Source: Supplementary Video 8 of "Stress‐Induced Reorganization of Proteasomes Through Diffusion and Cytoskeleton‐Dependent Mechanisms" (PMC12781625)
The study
The authors tag proteasome subunits with fluorescent proteins at their genomic loci in human HEK293A cells and use several imaging methods to ask where proteasomes are and how they move, at rest and under stimuli such as protein aggregates or changed membrane voltage.

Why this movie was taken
It belongs to single-cell patch clamp experiments in which the voltage of a live cell is switched between -100 mV (hyperpolarizing) and +100 mV (depolarizing), normally every 30 s; the label at top left gives the applied voltage. Cells express PSMB2-eGFP (20S core particle subunit) and are imaged in TIRF, which lights mainly fluorophores nearest the coverslip. Colour shows eGFP intensity (dark blue low, yellow to red high). There are four unlabelled panels. The text cites this video for DMSO and ethanol vehicle controls, beside cells given 5 µM Colcemid (microtubules) or Latrunculin A (actin) for 20 min; which panel has which treatment, and whether all four treatments are shown, is unsure. Raw frames were 60 ms, binned to 600 ms for analysis; the movie's interval and scale bar lengths are not stated.

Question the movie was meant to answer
Does the fluorescence near the coverslip change with the applied voltage in each panel, and do the panels differ?

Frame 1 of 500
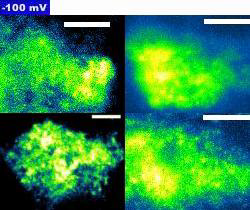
These human kidney-derived cells carry eGFP on PSMB2, a subunit of the 20S core, the proteolytic chamber of the proteasome. With 19S caps, the core forms the 26S proteasome, which unfolds and degrades ubiquitinated proteins. In other work, most proteasomes diffuse through the cytosol and nucleus, with only some held at membranes or cytoskeleton. TIRF reports mainly the PSMB2 within roughly 100-200 nm of the coverslip, so signal rises if proteasomes gather at the basal cortex, but also if the membrane moves closer to the glass. The patch pipette sets the voltage across the plasma membrane; the experiment asks whether switching it redistributes this basal pool, and whether microtubules or actin are needed.

Each cell is now held at -100 mV, well beyond the usual HEK resting potential, so this is a hyperpolarized starting point, not rest. PSMB2 is already present across each basal footprint but unevenly, with concentrated patches beside dimmer zones, probably combining local proteasome density with uneven adhesion. The lower-left cell has the most mottled pattern and the others are more diffuse; with treatments unassigned and optics possibly differing, I would not attribute that to a drug. One frame cannot show a voltage response; each cell must be compared with itself after the switch.

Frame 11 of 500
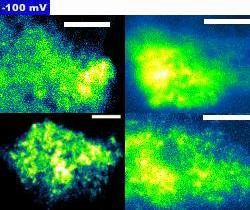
With the voltage still held at -100 mV, the basal PSMB2 pool turns over locally without redistributing across the cells, which sets the baseline for the first switch. In the lower-left cell, the fine mottling rearranges from frame to frame, and the patch near its upper edge breaks up and dims while the central one persists. The broad pattern lasts in every cell: the upper-left cell keeps its enriched tip, and the lower-right cell keeps its rounded PSMB2-poor zone. Probably, mobile proteasomes keep exchanging with the deeper cytosol, plus photon noise, while slower features such as membrane-to-glass distance or organelles excluding cytosol fix the larger pattern.

The upper-left and lower-right cells look slightly dimmer, whereas the main patch of the upper-right cell looks a little brighter. These drifts are small, and bleaching could explain the dimming. Since the voltage did not change, they show how much variation a real voltage response must exceed.

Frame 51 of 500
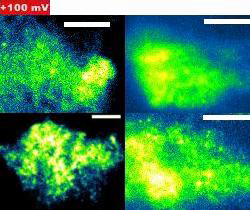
The lower-right cell begins to spread basal PSMB2 into its upper margin just as depolarization starts. This dim fringe, next to the upper end of its bright band, stays flat through hyperpolarization, then brightens by about a fifth at the current frame. The rise starts about two frames before the label changes, so label and amplifier may be slightly out of step, or this is chance; the next seconds will tell. If each frame is a 600 ms bin, 50 frames make 30 s. During the -100 mV step the same cell's lower patch and side arm strengthened slowly, the lower-left cell gained signal in its upper half, and the upper-right cell lost its central peak early. The upper-left cell kept its enriched tip.

Such gains probably reflect the basal membrane settling against the glass, or proteasome-rich cytosol entering the thin layer TIRF lights. The membrane field barely reaches into the cytosol, so any voltage effect on proteasomes would probably need an intermediary, such as ion flux, cell volume or cortical mechanics.

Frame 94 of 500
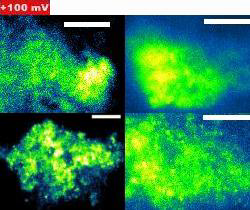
Under depolarization the lower-right cell redistributes its basal PSMB2 rather than simply losing it. Within about 15 frames (9 s if frames are 600 ms bins) the dim fringe along its upper margin brightens by about two thirds, and stays bright to the current frame. The rounded PSMB2-poor zone also fills in, strongest near frame 70, then partly empties again. Over the same time the lower patch and side arm fade steadily, so the bright centre flattens while the lit footprint widens. The cell does not slide sideways, so the margin gain is not drift. Membrane at the margin may be settling onto the glass, or proteasome-rich cytosol entering a thin edge; TIRF cannot separate these.

The lower-left cell loses roughly a tenth of its signal, mainly from its upper half, and darker gaps open in its mottled pattern. The upper-left cell keeps its enriched tip, and the upper-right cell changes little. One cycle cannot prove voltage control, but the fast onset at the switch makes it plausible; reversal at -100 mV is the test.

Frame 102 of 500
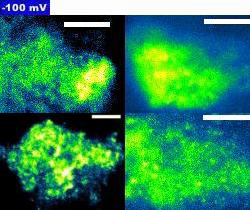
The lower-right cell pulls basal PSMB2 back from its upper margin as the voltage returns to -100 mV. The fringe that brightened at the start of depolarization begins to fade around frames 98-101 and has lost about a fifth of its signal by now, a second or so after the label changes if frames are 600 ms bins. The rounded PSMB2-poor zone empties too. A gain at +100 mV followed by a loss at the return, each starting close to its switch, favours a voltage-linked response over unrelated drift. The lower patch had faded gradually during the depolarized step and has not rebuilt.

In the lower-left cell, bright grains reshuffle between neighbouring frames while a PSMB2-poor gap near the centre stays in place, probably an organelle excluding cytosol or raised membrane. Soluble proteasomes would be expected to diffuse through the TIRF layer in well under a second, so patterns lasting seconds probably reflect cell architecture or confinement. The upper-left tip stays enriched, and the upper-right cell keeps its broad pattern.

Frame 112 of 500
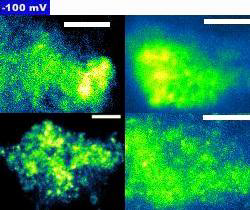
Two cells dim as hyperpolarization resumes. In the lower-right cell the upper margin has fallen close to its level in the first -100 mV step and stays there, the bright band's upper end fades, and the rounded PSMB2-poor zone empties again. The margin therefore completes a full gain and loss with one voltage cycle, as if edge membrane lifts from the glass or proteasome-rich cytosol leaves the thin edge. The lower patch and side arm behave differently: having faded at +100 mV, they reach their lowest point around the switch and have just begun to refill.

The lower-left cell loses close to another tenth of its signal, lowest around frames 105-110, while the two gaps beside its central patch hold their places. Its loss had begun during depolarization, so it continues across the switch rather than starting there. The upper-left tip stays enriched, and the upper-right cell changes by only a percent or so. The cells therefore differ: the two lower ones change clearly around this switch, the two upper ones do not.

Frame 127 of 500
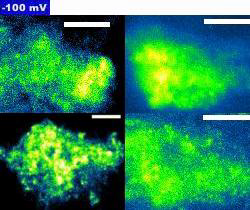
The basal PSMB2 pool in the lower-left cell recovers under sustained hyperpolarization, regaining over a tenth of its signal since its low around frames 105-110. The rise runs through the cell's centre and upper half, around a PSMB2-poor gap that keeps its place and gains a brighter rim. This cell also gained in its upper half during the first -100 mV step and thinned at +100 mV, so a slow voltage response is plausible. Proteasomes may be accumulating near the cortex, or the basal membrane settling closer to the glass; a gain cannot be bleaching, though focus drift could contribute.

In the lower-right cell the lower patch and side arm creep up too, but the upper margin stays dim and the rounded PSMB2-poor zone stays open. Its centre and its edge thus seem to follow the voltage in different ways: the centre fills slowly at -100 mV, the edge brightened only at +100 mV. The upper-left and upper-right cells show no comparable change.

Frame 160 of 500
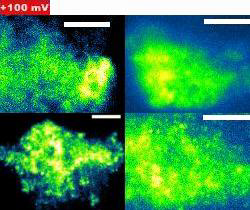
The lower-right cell repeats its response to depolarization. Through the rest of the -100 mV step its lower patch and side arm kept rebuilding while the upper margin stayed dim. At the switch the margin brightens promptly, by roughly a third within ten frames, and the upper end of the bright band and the rounded PSMB2-poor zone gain with it. The timing repeats the first depolarized step, which favours a voltage link. It also separates two behaviours: the centre fills slowly at -100 mV, whereas the edge fills quickly at +100 mV, probably through different local movements of membrane or cytosol.

The lower-left cell peaks near the end of -100 mV and then eases by a few percent, with the rim of its persistent gap still bright. That again fits slow filling while hyperpolarized. The upper-left tip keeps a bright outer streak and an inner one around a poorer notch, probably an organelle or locally raised membrane; the ring it forms in single frames is mostly noise. The upper-right cell shows little net change.

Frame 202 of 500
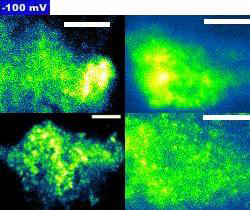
The lower-right cell holds its widened basal PSMB2 footprint through the whole depolarized step. The upper margin, the upper end of the band and the filled-in PSMB2-poor zone stay bright to the end, still so in the first frames labelled -100 mV. Only the lower patch and side arm thin, by about a tenth. This is the same redistribution from centre to edge as in the first cycle, so the cell gains at its margin under depolarization while its centre declines. A sustained edge signal suggests membrane held nearer the glass, or cytosol retained there, for as long as the voltage lasts.

The lower-left cell keeps most of its signal through the step, then drops by several percent around the switch to -100 mV, with wider PSMB2-poor gaps. The upper-right cell's main band strengthens by about 5% during the step, which it did not do in the first. The upper-left tip brightens late in the step and is strong now; because this began before the switch, it is not a response to -100 mV.

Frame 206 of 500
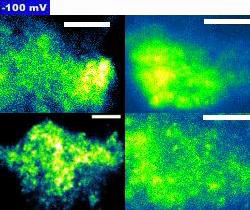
The lower-right cell withdraws basal PSMB2 from its upper margin within about four frames, some 2-3 s if these are 600 ms bins. The fringe loses about a fifth of its signal, the upper end of the bright band fades, and the rounded PSMB2-poor zone opens again. The drop begins about three frames after the label changed and repeats the loss seen at the previous return to -100 mV. That makes it a reproducible response to the end of depolarization in this cell. Its speed fits membrane peeling from the glass, or cytosol leaving a thin edge, better than slow drift.

The lower-left cell flickers: grains along its central column merge and its arm brightens briefly, but the cell as a whole remains several percent dimmer than before the switch, so this is not yet recovery. The upper-left tip loses its sharpest streaks but stays enriched, and the upper-right band's central peak softens slightly. Neither upper cell shows the lower-right cell's abrupt change.

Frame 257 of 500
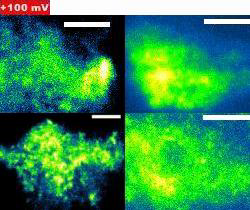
The lower-right cell refills the centre of its basal PSMB2 pool during hyperpolarization and then, as depolarization begins, starts to brighten at its edge. The lower patch and side arm climb slowly from early in the -100 mV step, while the upper margin and the rounded PSMB2-poor zone recover only a little. Within about six frames of the switch to +100 mV the margin is already a tenth brighter and rising. This is the third time that edge brightening has followed depolarization, and the third slow central gain at -100 mV. The zone's clear outline at this frame comes from its surroundings brightening, as expected of an organelle or raised membrane that excludes proteasomes.

The lower-left cell also regains signal during the -100 mV step, mostly by midway, then holds with small fluctuations. The upper-right cell's central peak softens early and returns late. The upper-left cell's body and the inner part of its tip thin, while the outermost edge stays bright; bleaching could explain the body, but not why the loss spares the edge.

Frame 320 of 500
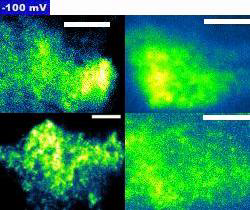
The lower-right cell keeps its margin bright through depolarization and loses it again soon after the return to -100 mV. The upper margin gained about a quarter early in the +100 mV step, the upper end of the band rose with it, and the rounded PSMB2-poor zone filled in. The side arm began to fade midway through the step. The margin then drops over about four frames, starting six or seven frames after the label changed, and the zone reopens. This third repeat makes unrelated drift unlikely. The drop came at the label or about three frames after it in the first two returns, so either the response is slowing or the label runs slightly ahead of the real switch.

The lower-left cell thins by nearly a tenth during the +100 mV step, then regains signal in its upper half at -100 mV, as in its first cycle. The upper-right cell's peak softens and its side arm dims. The upper-left tip stays enriched, mainly along its outer edge. The two lower cells thus track the voltage in their own ways, while the upper two do not visibly do so.

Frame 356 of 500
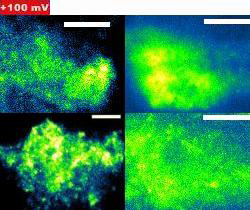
The basal PSMB2 pool now grows slowly in both lower cells under hyperpolarization. The lower-left cell gains nearly a tenth over this interval, first in its upper half and then along its arm, while its central gap persists; it has gained late in every -100 mV step, though less evenly in the third. In the lower-right cell the side arm gains about 5%, the lower patch hardly changes and the rounded PSMB2-poor zone stays open. Its upper margin creeps up by about a tenth, but has shown no fresh rise five or six frames into +100 mV. That delay is longer than in earlier cycles, so the next seconds will show whether the edge responds again.

The upper-right cell's side arm brightens around a PSMB2-poor spot, probably an excluding organelle, but its main band changes by only about a percent. The upper-left tip stays enriched while its inner part and body dim slightly. Settling membrane or inflowing cytosol could produce the slow lower-cell gains; bleaching could not.

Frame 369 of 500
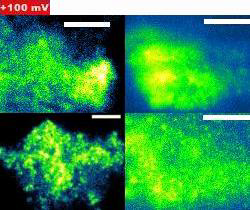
The lower-right cell brightens its upper margin for the fourth time under depolarization. The fringe rises by nearly a fifth between about frames 358 and 364, the upper end of the bright band strengthens, and the rounded PSMB2-poor zone fills in. The lower patch gains a little too, merging separate spots into a more continuous band. The onset is several frames later than in the first two depolarized steps, which may mean a slower response or a label that increasingly leads the real switch.

The lower-left cell thins instead, by about 5%, losing grains from its upper half and arm. It also thinned over the first and third +100 mV steps, so its direction is opposite to the lower-right margin but fairly consistent. The two cells could share one voltage-driven change in membrane height or cytosol flow that acts differently on edge and centre; this is a guess. The upper-left tip regains a little signal behind its outer edge, and the upper-right cell's side arm softens.

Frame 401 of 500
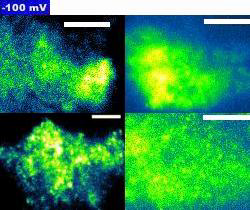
The lower-right cell keeps its widened basal PSMB2 footprint for the rest of the depolarized step and just past the label change. The upper margin, the upper end of the band and the filled-in rounded zone all stay bright, and the lower patch holds nearly level. Only the side arm fades, by about 5%. Depolarization therefore sustains the gain rather than thinning the pool, as in earlier cycles, and the first frame labelled -100 mV brings no loss yet. A footprint that stays wide for some 20-25 s suggests a maintained change in membrane contact or cytosol thickness.

The lower-left cell stays a few percent below its level at the start of the step, with signal moving between its lower column and upper half. The upper-right cell strengthens its main band by about 4% while its outer side arm fades, so signal is partly redistributed. The upper-left cell's tip keeps its enrichment as its body fluctuates and ends dimmer. The upper cells show nothing that recurs at each voltage step.

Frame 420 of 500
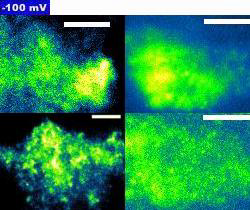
The lower-right cell narrows its basal PSMB2 footprint once more under hyperpolarization. For about nine frames after the label changes the upper margin stays bright, then it loses some 15% within three or four frames. The upper end of the band fades and the rounded PSMB2-poor zone reopens with it. This is the fourth such loss after four depolarized steps. The drops have come near the label, then about three, six and nine frames after it; such even slippage suggests that the real switching runs a little slower than the label, though a lengthening response is possible.

The upper-left cell gains behind its outer edge, so the enriched zone broadens toward the body, a rise bleaching cannot produce. The upper-right cell's upper peak softens and its main band weakens, undoing most of its recent gain. The lower-left cell mainly reshuffles grains around its persistent gap without net change. Only the lower-right cell shows an abrupt change here.

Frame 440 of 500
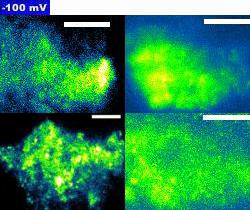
The lower-right cell stays in its narrowed state as hyperpolarization continues. Its upper margin dims a little further, the upper end of the band does not recover, the rounded PSMB2-poor zone stays open, and the lower patch holds level. Only the side arm creeps up by a few percent, so the slow central refilling seen in earlier -100 mV steps is now barely visible. The cell's centre has been losing contrast through the movie, while the dark surroundings have slowly brightened, so bleaching, haze or display correction may be hiding a weak gain.

The upper-left cell loses its recent tip gain with the voltage unchanged: the enriched zone contracts to the outermost edge while the body thins. Because the edge itself stays bright, the membrane behind it may be lifting or proteasome-rich cytosol withdrawing. The lower-left cell gains briefly, then eases, its signal shifting from its upper lobe to the lower end of its column beside the persistent gap. The upper-right cell keeps its pattern while fading slightly.

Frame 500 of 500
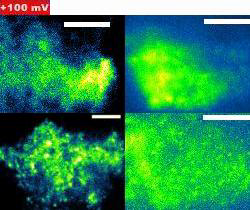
The lower-right cell brightens its upper margin for the fifth time in five depolarized steps. The fringe stays dim until about frame 463, a dozen frames after the label, then gains about a fifth and remains bright to the end. The rounded PSMB2-poor zone fills in, then partly empties late, and the upper end of the band recovers slightly; the lower patch stays flat. The pattern is therefore weaker in the centre but unbroken at the edge. Successive changes come about 52 frames apart, so the growing lag more likely means that the label leads the real switching than that the response is failing.

The lower-left cell thins by about a tenth at +100 mV, as it did in most earlier cycles. The upper-left cell's body and the upper-right cell fade gradually across the switch.

Across the movie, one cell's edge follows depolarization repeatedly, a second cell follows more weakly and in the opposite direction, and two show nothing clear. With treatments unassigned, these differences cannot be credited to microtubules or actin.

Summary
PSMB2-eGFP marks the 20S proteolytic core of the proteasome. TIRF reports mainly the PSMB2 close to the coverslip, so brightness depends on both local proteasome density and membrane-to-glass distance. If frames are 600 ms bins, the movie lasts about 300 s, with ten alternating 30 s voltage steps.

Each cell keeps a broad architecture while basal PSMB2 reshuffles within it. The lower-right cell changes with the voltage: in all five depolarized steps its upper margin brightens, by about two thirds at first and a fifth at the end, and its rounded PSMB2-poor zone fills. Both reverse after each of the four returns to -100 mV. Its lower patch and side arm instead fill slowly at -100 mV and thin during +100 mV, weakly in later cycles. The lower-left cell tends to gain at -100 mV and thin at +100 mV. The upper cells fade slowly without a repeated voltage step. The cells do not shift sideways, and uniform lamp or display changes could not brighten an edge while the centre fades. Voltage-linked changes in membrane height, cell volume or cytosol flow are likely, but TIRF cannot separate these from proteasome recruitment.

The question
Yes for one panel, probably for a second. The lower-right cell's margin rises near frames 49, 151, 253, 357 and 463 and falls near 98, 204, 307 and 410. These changes are about 52 frames apart, against 50 for the label, so the label probably slips against the real switching; another patched cell in the study (Supplementary Video 6) fluctuates with a similarly long period. The lower-left cell's rhythm matches the voltage period more weakly (frames 112-147 gain, 51-100 and 257-300 loss). No such rhythm appears in the upper cells; a whole-cell change above about 3% (upper right) or 5-10% (upper left) should have been detected. The panels therefore differ, but treatments are unassigned and each panel shows one cell, so no role for microtubules or actin follows. Brightness is read from a colour display whose background rises in the lower-right panel, so slow trends and exact sizes are uncertain.

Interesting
First, edge and centre of the lower-right cell respond differently: the edge fills quickly at +100 mV, the centre slowly at -100 mV. The rounded PSMB2-poor zone fills and reopens with the edge. I am confident of the pattern, not of its cause. A membrane dye and a cytosolic red protein, with multi-angle TIRF, would separate membrane approach from proteasome recruitment.

Second, the lower-left cell develops an isolated PSMB2 focus near its lower margin. It brightens gradually, faint at frame 102, distinct by 206 and more than twice as bright by 500, through both voltages. It could be a proteasome cluster or a remaining adhesion site. The focus is clear, its cause is not; a paxillin marker and FRAP would help.

Third, the upper-left cell keeps PSMB2 enriched at its tip throughout, but the enrichment contracts to the outermost edge as the inner tip and body dim. This could mean closer membrane contact or retention there. Ratio imaging against a cytosolic red protein would test it.

